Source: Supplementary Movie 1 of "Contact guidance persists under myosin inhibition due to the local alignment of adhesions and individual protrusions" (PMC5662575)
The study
The authors place cultured cells on fibrous substrates (2D electrospun polycaprolactone scaffolds or 3D collagen gels), film them, and ask how the cells respond to fiber orientation, with and without drugs that inhibit non-muscle myosin II.

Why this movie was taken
It is the untreated control, to be compared with a similar movie of inhibitor-treated cells. HT-1080 human fibrosarcoma cells, stained with the membrane dye DiI, were seeded on a fibronectin-coated scaffold of aligned fibers about 700 nm in diameter. The fibers are not shown in the frames. DiI brightness is displayed as an intensity heatmap because cells differ greatly in brightness; the colors have no physiological meaning. Single panel, low magnification (10x objective), many cells. The white box marks the area enlarged in a figure of the paper. Filming began within about 20 min of seeding; the methods give one z-stack per minute for 30–45 min for such movies (45 frames here). No clock or scale bar is visible; the stated pixel size is 0.83 µm, so the field is about 425 µm wide.

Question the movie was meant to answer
How do the shape, orientation and protrusions of untreated cells behave over time on an aligned-fiber substrate?

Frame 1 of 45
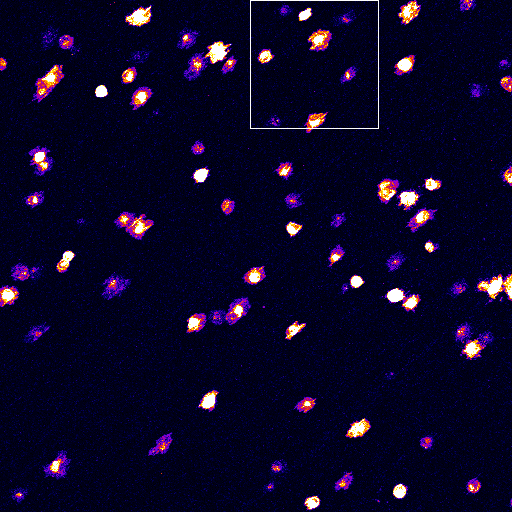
These HT-1080 fibrosarcoma cells are in the first stage of adhesion, changing from suspended spheres into spread cells on the aligned fibers. In cells generally, integrins bind fibronectin, Rac and Arp2/3-driven actin polymerization pushes the membrane outward, and non-muscle myosin II pulls on the adhesions and retracts weakly held edges. A 700 nm fiber offers adhesion along its length but little across the gaps, so protrusions lying along it should last longer. Whether myosin contractility is needed for that bias is what the comparison with inhibitor-treated cells will test; this control shows the response with contractility intact. DiI marks membrane only, so actin, myosin and adhesions must be inferred from cell outlines.

Attachment is out of step across the population. A few cells are still smooth spheres about 11–13 µm across, probably barely attached. Many others have a bright, thick center with a thin, ragged skirt of membrane, as expected of early spreading. Several are already elongated, with pointed ends and short spikes along one shared diagonal, lower left to upper right. Because separate cells agree on this axis, it is probably the hidden fiber direction, sensed within about 20 minutes of seeding. Most cells remain short, and some still have protrusions pointing off-axis.

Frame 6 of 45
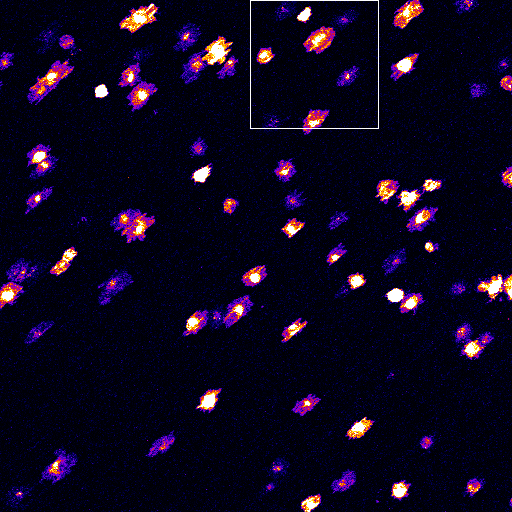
The cells are now converting early attachment into spreading polarized along the fibers. In about five minutes (at one stack per minute), typical cell length rises from about 17 to 23 µm while width barely changes, supporting the earlier reading of the shared diagonal as the fiber axis. At upper left, a long shape with two bright centers, probably two touching cells rather than one, grew from roughly 40 to 50 µm overall. A short cell at mid-left stretched from about 20 to 32 µm, drawing out a tapered tip. Both ends generally advance while the cell body stays nearly in place, so this is bipolar spreading rather than migration. In several cells, including the large one in the box, the thick center gives way to a broader, flatter body, as if rounded-up membrane and volume are feeding the spread.

Attachment remains staggered: two spheres have just sprouted short spikes, while others stay smooth. Some cells, especially in contacting groups, also widen off-axis. Actin-driven protrusion stabilized by adhesion along fibers probably explains the bias; myosin's contribution cannot be read from this control alone.

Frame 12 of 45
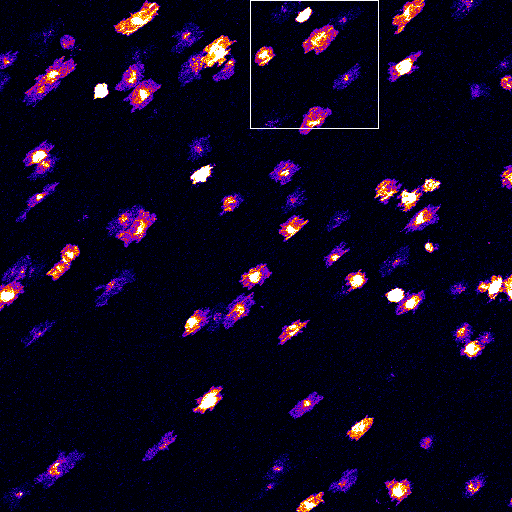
The cells are now refining their polarity: the ends along the fiber axis keep advancing while, in some cells, side protrusions stop growing or withdraw. The slender cell at mid-left extends steadily at both tips, from about 31 to 47 µm in roughly six minutes, its lower end narrowing to a thin process. Near the bottom left, one cell lengthens from about 31 to 38 µm as its flanks draw in, and a ragged cell at lower center becomes a smoother, axis-aligned strip. Protrusions on fibers are probably being stabilized by integrin adhesions, while poorly anchored sides retract, perhaps through myosin II contraction, although membrane tension alone could also trim them.

Later attachers repeat the sequence: a nearly round cell left of center grows spikes and elongates along the axis. Alignment is not uniform. One bright cell near the bottom still extends spikes in several directions, a contacting group at left stays broad, and a few compact spheres barely change. Cell bodies still move little.

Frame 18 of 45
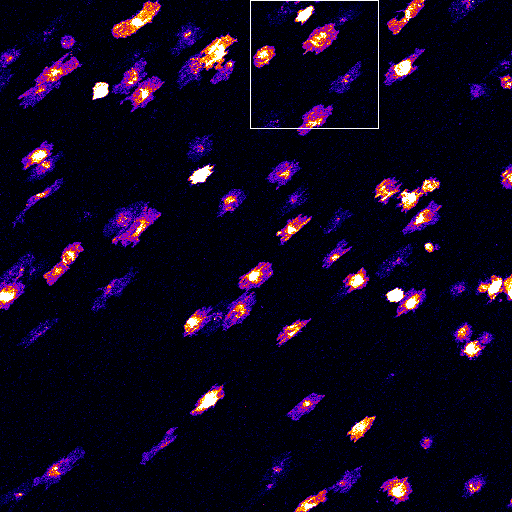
The cells are consolidating a spindle shape: their ends keep advancing along the fiber axis while flanks of some become smoother and narrower. The slender cell at mid-left lengthens from about 48 to 59 µm in roughly six minutes, still from both tips. Near the bottom, left of center, a bright cell that had spikes on several sides lengthens from about 33 to 38 µm and tapers below, although one short spike still stands out on its upper flank. At the top right beside the box, a broad cell draws in to a waist behind a wide lower end. Losing side membrane while the ends grow suggests that off-axis protrusions are poorly anchored and get pulled in, probably by myosin II, whereas fiber-bound tips persist; lower side protrusion or membrane tension could do the same.

Neighbors do not prevent this. In the broad contacting group at left, the brighter cell draws out into an axis-aligned strip, and its boundary with the dimmer cell becomes clearer. A late spreader left of center grows from about 25 to 31 µm. One bright cell near the bottom edge instead spreads broadly without aligning, and several compact spheres barely change.

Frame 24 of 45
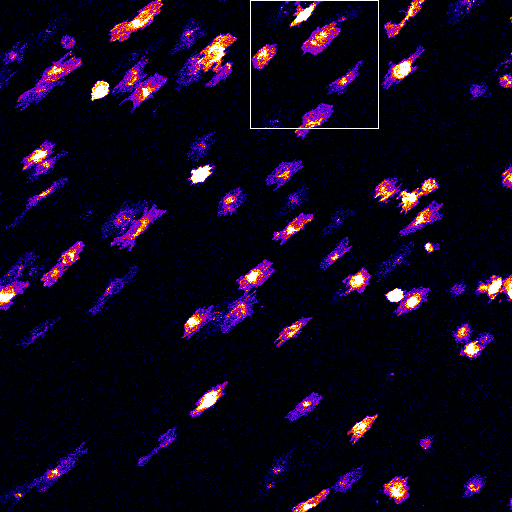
The cells are moving from spreading toward thinning, probably under tension: tips creep outward along the fiber axis while the membrane between them draws in. The slender mid-left cell still lengthens, to about 66 µm, mostly through its thin lower process. Below it, a dim, ragged cell loses its side bulges and becomes a spindle, growing from about 51 to 58 µm. Two cells, one near the bottom left and one at the top right beside the box, narrow to a thin neck behind an expanded end that holds or creeps outward. In a contacting pair near the top left, one cell's edge curves inward between two persistent points. Such shapes suggest anchored tips under inward pull from myosin II, membrane tension or both, though cell volume shifting between lobes could also thin a neck. Thinness alone does not report myosin: blebbistatin-treated breast carcinoma cells on collagen lines also make long, thin protrusions along them [PMC6244288].

Late attachers still join in: a bright, compact cell at the top of the box elongates from about 20 to 30 µm along the axis. The broad cell near the bottom edge remains unaligned, and several compact cells barely change, so the response is still staggered.

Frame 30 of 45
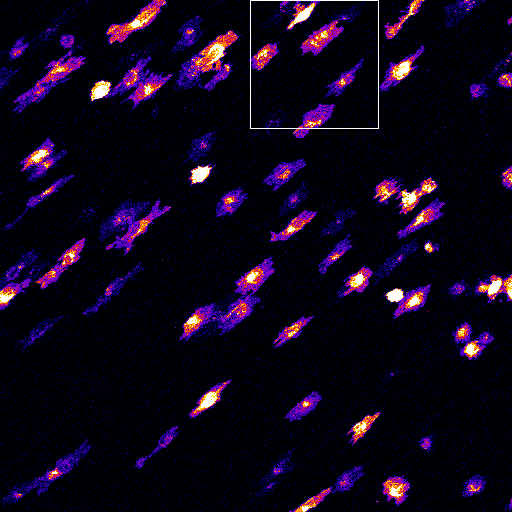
The cells continue bipolar elongation while their midsections thin. The slender mid-left cell gains about 6 µm (to roughly 72 µm), close to the roughly 7 µm of the previous six minutes but well below the 10 µm or more of earlier ones; other elongating cells show a similar, gradual decline. HT-1080 cells on flat substrates also spread fast at first and then slowly [PMC6310885]; a shrinking membrane reserve, rising tension or weaker protrusion could explain it. The slender cell's gain is now mainly at its upper tip, while its thin lower process stays nearly still, so the two ends can advance independently. Its bright body also shifts about 4 µm toward that upper tip, perhaps the start of migration.

In the contacting group below it, the brighter cell stretches from about 54 to 64 µm as its middle narrows and its upper end splits into two prongs. The necked cell at bottom left thins further as its ends separate slightly, and the large cell at the top edge becomes waisted. Persistent ends around a narrowing middle fit anchored tips under myosin II contraction, though end growth alone could also draw material from the middle.

A bright cell right of center trims its ragged lower side into a more aligned shape. The broad cell at the bottom and several compact ones still do not elongate.

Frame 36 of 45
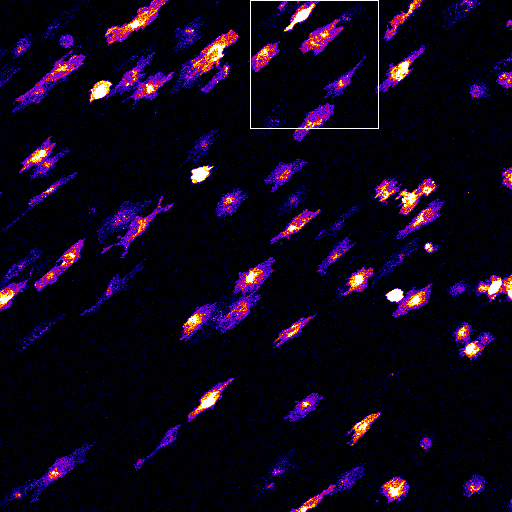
The cells are now clearing membrane from between their anchored points, leaving thin processes, while elongation along the fibers continues. In the contacting group at left, the brighter cell's broad, ragged lower end hollows out over several minutes into two narrow prongs. Their tips hold or creep outward as the web between them withdraws, so the ends are probably gripping separate fibers while myosin II, membrane tension or both pull in the unsupported sheet. This supports anchored tips more strongly than a thinning waist did, because tip growth alone would not hollow out the web.

The slender mid-left cell gains another 7 µm or so, to about 79 µm, and its thin lower process advances again. At the lower right of the box, a dim cell draws its upper end into a thin process whose tip advances about 3 µm while its body shifts about 2 µm the other way, so this cell is losing its symmetry. A dim cell right of center narrows while lengthening from about 35 to 45 µm, and a brighter neighbor tapers its blunt lower end. The broad cell near the bottom edge stays unaligned and becomes rounder, losing some of its lower spikes; several compact cells barely change.

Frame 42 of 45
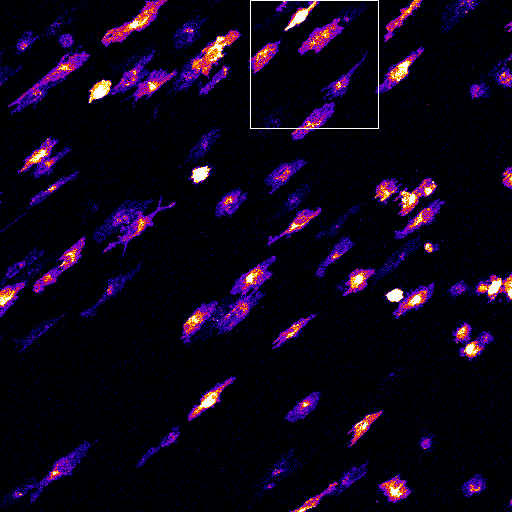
The cells are now sorting their protrusions: many along the fibers are kept and thickened, while poorly held ones shrink. In the contacting group at left, the brighter cell builds its axis-aligned lower prong into a thick, straight extension of the body, as the other lower prong becomes a thin side branch. Its axis-aligned upper prong also advances slightly. Lower right, another cell sheds a short spike beside its aligned lower tip and lengthens slightly, from about 39 to 42 µm. A second spike on its flank, roughly parallel to the axis, persists, as expected if it holds a neighboring fiber.

Anchorage is reversible. The necked cell at bottom left loses the bulb at its lower end and shortens from about 51 to 46 µm, so that end was not permanently fixed; myosin II pull or weakening adhesion could explain it.

Elongation has slowed but not stopped: the upper-left pair's brighter cell extends its lower process along its neighbor until the two tips are nearly level, and the slender mid-left cell's process reaches the field edge. The broad unaligned cell near the bottom regrows spikes on several sides, so it still protrudes but has not stabilized one axis.

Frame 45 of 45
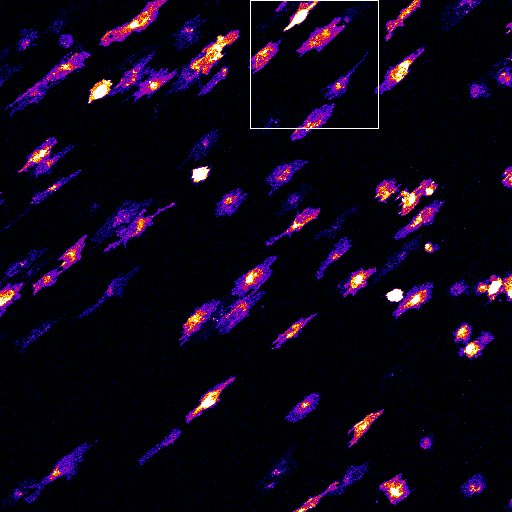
The cells are still sorting their protrusions: some off-axis branches are withdrawn while most axis-aligned ends survive. In the contacting group at left, the brighter cell progressively absorbs its side-pointing upper prong over about three minutes and loses most of its lower side branch, while both aligned processes hold their reach. It goes from forked to nearly a simple spindle. Selective loss beside a surviving sibling points to weaker adhesion on the off-axis branch, with myosin II probably pulling it in, although local actin loss or membrane tension could suffice.

Aligned ends remain adjustable too. The necked cell at bottom left keeps withdrawing its aligned lower end, shortening by another 3 to 5 µm while its neck fills out into an even strip. The slender mid-left cell advances its upper tip about 2 µm while its lower process appears to draw back from the field edge, though that process is very dim.

Most other cells barely change, and the broad cell near the bottom stays spiky and unaligned. Untreated cells thus end mostly as axis-aligned spindles. Most bodies have moved only a few micrometers, but several have shifted 10–19 µm along the axis since the start, so migration is beginning in some; myosin's role awaits the inhibitor comparison.

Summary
HT-1080 cells attach to fibronectin-coated fibers and turn isotropic spreading into uniaxial spreading. Actin-driven protrusions probably last longer where integrins can grip along a fiber, while poorly held membrane is withdrawn by myosin II, membrane tension or both. None of these molecules is visible here.

In frame 1, most cells were spheres or short, ragged spreaders, though several already shared one diagonal. Over the first 11 minutes or so (frames 1–12), thick bodies flattened and lengthened along it, usually from both ends; typical length rose from about 17 to 26 µm with little change in width. By about 23 minutes (frame 24), side spikes had fallen away in many cells and about half were at least twice as long as wide. Elongation slowed gradually. The slender mid-left cell grew from about 48 µm in frame 12 to 66 µm in frame 24 and 79 µm in frame 36; its upper tip then crept a few micrometers further while its lower process reached the field edge, so its final length is unknown. From frame 30 to 45, some cells hollowed out webs, kept axial processes and absorbed side branches. Most bodies moved only a few micrometers, but several shifted 10–19 µm along the axis. Attachment stayed staggered, and roughly a fifth to a quarter of the cells remained compact.

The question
Untreated cells become elongated, mostly bipolar spindles along a common axis, clearly so from frame 12 to 24 and maintained to frame 45, when nearly all elongated cells lie within 20° of it. Their axial protrusions generally extend and persist, while many lateral ones shrink; the contacting cell at mid-left shows this best, forking by frame 36 and nearly a simple spindle by frame 45. Protrusions remain adjustable, since axial ends sometimes retract.

The movie answers the shape and mutual-orientation parts clearly. Its answer is partial for protrusions, because very thin or dim ones may be missed, and for alignment to fibers, which are hidden. It cannot show by itself whether myosin II is required. In the companion movie, cells treated with Y-27632 and ML-7, which block upstream activators of myosin II, align at least as tightly and become longer, with thin, often branched tails. Contractility therefore seems unnecessary for orientation and more likely limits length and clears tails. That comparison is one movie each, and the treated cells are sparser and touch less.

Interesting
1. Cell necks are reversible. The top-right cell has a thin neck in frame 24 that is thicker by frame 36, and the bottom-left cell's neck and terminal bulb become an even strip by frame 45. Membrane tension and cytoplasmic flow between lobes may be responsible. I am confident of the shapes, unsure of the cause. Volume and tension imaging, with local myosin inhibition, would test it.

2. Some cells never align. One bright cell near the bottom repeatedly grows and loses spikes, and several compact cells and clusters, mainly at right, hardly change. Locally disordered fibers, poor adhesion, cell contact or damage could explain this. The heterogeneity is clear, its cause unknown. Imaging fibers, adhesions and a viability dye together would help.

3. Some bipolar cells become asymmetric and start to move. The lower-right cell in the box ends with one long, thin process and a blunt opposite end, and its body shifts about 11 µm toward the blunt end; the slender mid-left cell's body shifts about 19 µm away from its thin process. The thin processes may become trailing tails, but their tips also advanced outward, so they were not simply left behind. I am confident of the shifts, not of the cause. Hours-long tracking with actin and adhesion reporters would test it.

